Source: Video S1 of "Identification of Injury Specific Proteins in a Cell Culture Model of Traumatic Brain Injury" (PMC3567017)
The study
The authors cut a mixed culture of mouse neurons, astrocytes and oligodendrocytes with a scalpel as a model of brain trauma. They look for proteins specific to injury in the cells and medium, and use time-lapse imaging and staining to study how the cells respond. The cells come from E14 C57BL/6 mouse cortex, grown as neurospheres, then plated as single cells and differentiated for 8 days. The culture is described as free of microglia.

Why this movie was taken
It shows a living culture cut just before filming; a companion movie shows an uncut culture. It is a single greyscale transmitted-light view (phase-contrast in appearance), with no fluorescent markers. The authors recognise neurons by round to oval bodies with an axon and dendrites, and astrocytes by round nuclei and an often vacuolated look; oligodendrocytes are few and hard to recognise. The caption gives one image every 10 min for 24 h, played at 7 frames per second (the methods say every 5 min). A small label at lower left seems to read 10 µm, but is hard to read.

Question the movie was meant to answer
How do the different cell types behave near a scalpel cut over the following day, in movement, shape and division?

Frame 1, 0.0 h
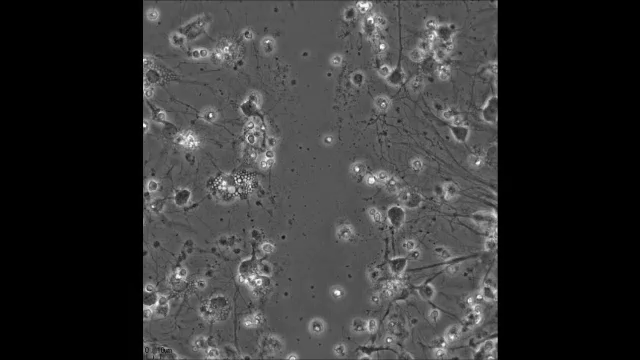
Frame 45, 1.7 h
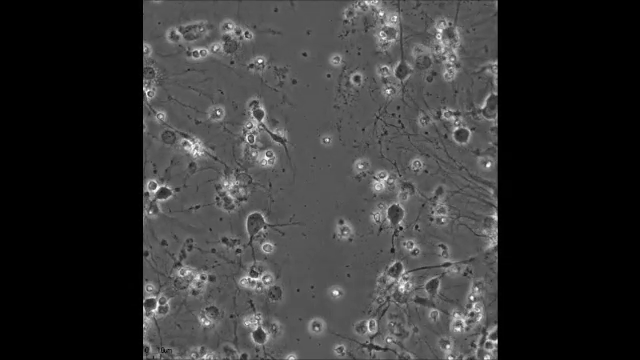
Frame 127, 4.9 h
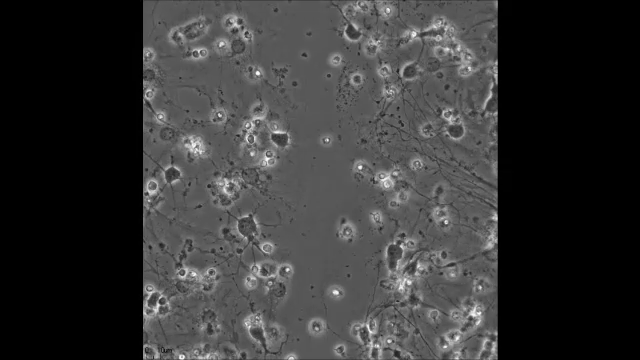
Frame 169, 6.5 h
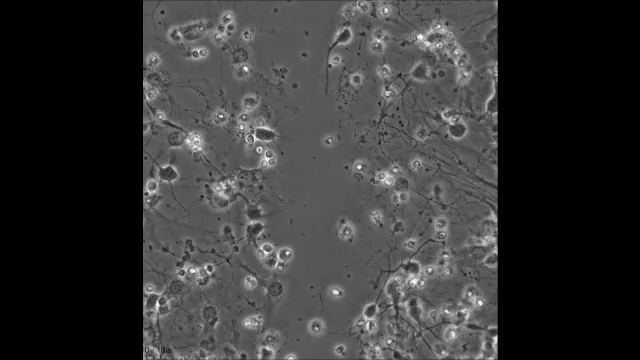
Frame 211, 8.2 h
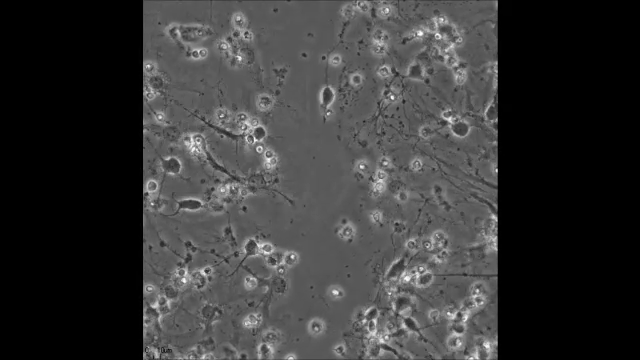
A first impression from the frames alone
A cell that looks like a settled neuron retreats, loses its long process, then becomes a migrant that reaches the cut about 15 h later. On the contact sheets one soma can be followed almost continuously. At 0 h it has a compact body with a single long process. Between about 3 and 7 h the soma shifts one to two body lengths away from the cut, and the long process bends and is lost. The soma stays there, paler, until about 10 h. From 11 h it is elongated, and from 13 to 15.8 h it moves back to the cut edge, where it meets the upper-lane cell and then settles. The notes treat the early neuron and the later 'right-bank neighbour' as unrelated. If they are one cell, injury may return an apparently settled neuron to migration after a long delay. Alternatively, the long process was a leading process and the cell was immature from the start. Identity between about 7 and 11 h, when contrast is low, is the weak link.

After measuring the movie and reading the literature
One young neuron backs off, then returns
One neuron-like cell beside a scalpel cut loses its long upper arm, drifts a little away from the wound, waits for hours, and then moves its body along an arm on the other side towards the wound; whether the wound caused this cannot be told from one cell.

First, what could not be tested. There is one cell of this kind in one injured film, no maturity marker, no film from before the cut, and no reliable count of such histories with and without a cut: automatic tracking was too noisy. Cause therefore stays open.

What is seen is solid. The neuron beside the upper right margin at the start and the migrant that meets the upper-lane cell at about 15 h are one cell. The film has 145 distinct images with almost no drift, and the soma can be followed through them. In the doubtful period, 7-11 h, it never jumps more than 4.5 px, against a width of about 16 px. It shifts 24 px away from the cut by 7 h, stays near there until about 10 h, stretches to the lower left, and travels quickly between 13.5 and 16.5 h. It stops about one body width short of the lane margin and drifts back.

Two details change the reading. The long upper process was not the only one: by 1-3 h a fine neurite leaves the opposite pole, and a process on that side thickens into the leading process by 10-11 h. And the upper process moves right ahead of the soma, about where another cell's process crosses it, before it vanishes. Drag by a neighbour and the cell's own pull look alike here.

Evidence on cause is mixed. For ordinary behaviour: the authors state that most neurons in this culture are not fully mature; one neighbour runs down, up and down again; one cell in the uninjured film shortens its process, stalls, regrows it and moves its body into it. But that cell stalled only about 1.5 h and kept its direction, so it is no full match. Against: a second right-bank cell stays round until about 14 h and then also moves down and left, which would fit a delayed response to injury.

The paper reports neurons moving towards and along the cut and early loss and regrowth of extensions, but not this history; none of its figures shows tracks. Replacing the leading process by a new branch from the soma, with reversal, is known in migrating cortical interneurons (also 29, 34).

My conclusion: a real single-cell history, most likely a polarity change in an immature neuron (about 0.7). Return of a settled neuron to migration because of injury is not shown (about 0.1).

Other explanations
1. Injury returned a settled neuron to migration after a long delay (first reader). For: true sequence; the second right-bank cell also starts late; final move towards the cut. Against: no sign it was settled (the soma already shifts about 7 px towards its upper process in the first hour); authors call the neurons immature. Late onset also occurs without injury, though by another route: 1 S2 cell stays near one place to about 16 h, divides near 17 h, and a daughter then moves. About 0.1.
2. Mechanical drag: another cell's process crosses the upper process from about 2.5-3 h; the process moves right ahead of the soma and goes when other material arrives. Against: the rightward drift (399 to 403) has already begun by 2 h, before the crossing is clear; no force measured; the cell's own pull would look alike. About 0.35 as the cause of the retreat only; compatible with the main explanation.
3. Injury-guided choice of the new direction, as the authors propose for neurons in general. One cell cannot test it; the path follows neurites already there. About 0.35 as a contributor; compatible with the main explanation.
4. Two different cells: continuous tracking. Below 0.03.
5. Splice, drift or repeated frames: excluded by a check.

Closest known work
Nearest: PMC10695954 (passages read): in cultured cortical interneurons a new branch from the soma is chosen as leading process while the former one retracts, giving drastic direction changes including reversal. Same kind of event; differs in cell source, in the hours-long stall and in the nearby cut. Left as new: only one more example, with a long stall, beside a cut.
PMC11412908 (passages read): control interneurons show frequent but very short reversals; active PAK3 makes them long.
PMC1950908 (passages read): 11-15% of interneurons turn back after contact with radial glia; others pause, then go on or turn.
PMC4231986 (passages read): multipolar cortical neurons extend and retract processes, then resume bipolar migration.
PMC3236753 (passages read): nearly half of neonatal interneurons were stationary during 1 h of filming.
PMC3312890 (passages read), same group and culture: neurons migrate towards and along the cut, motility is enhanced by injury, and some neurons express nestin. No retreat and return in the passages read.

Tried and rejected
Automatic dark-blob tracking of both films flagged reversals in 11 of 26 mobile tracks in S1 and 54 of 194 in S2. Taken at face value this is higher in the injured film, against my reading, but S2 gave 139 detections per frame against 31 and links debris and neighbours, so I use it for neither side. Automatic track of the upper-lane cell stuck and was replaced by reading a check. First target track lost the soma after about 14 h, replaced in a check. A line measurement of the top of the upper process (rows 15-22) lost contrast at 1.7 h while the process is still visible by eye, so it is not used. My first description of the S2 cell as losing its process was corrected after viewing every 10 min. A left-bank cell followed as well wanders and turns pale after about 16-17 h without a comparable return. The scale bar is too coarse to use. Eight searches found no report of this exact sequence beside a cut; that is a limited search.

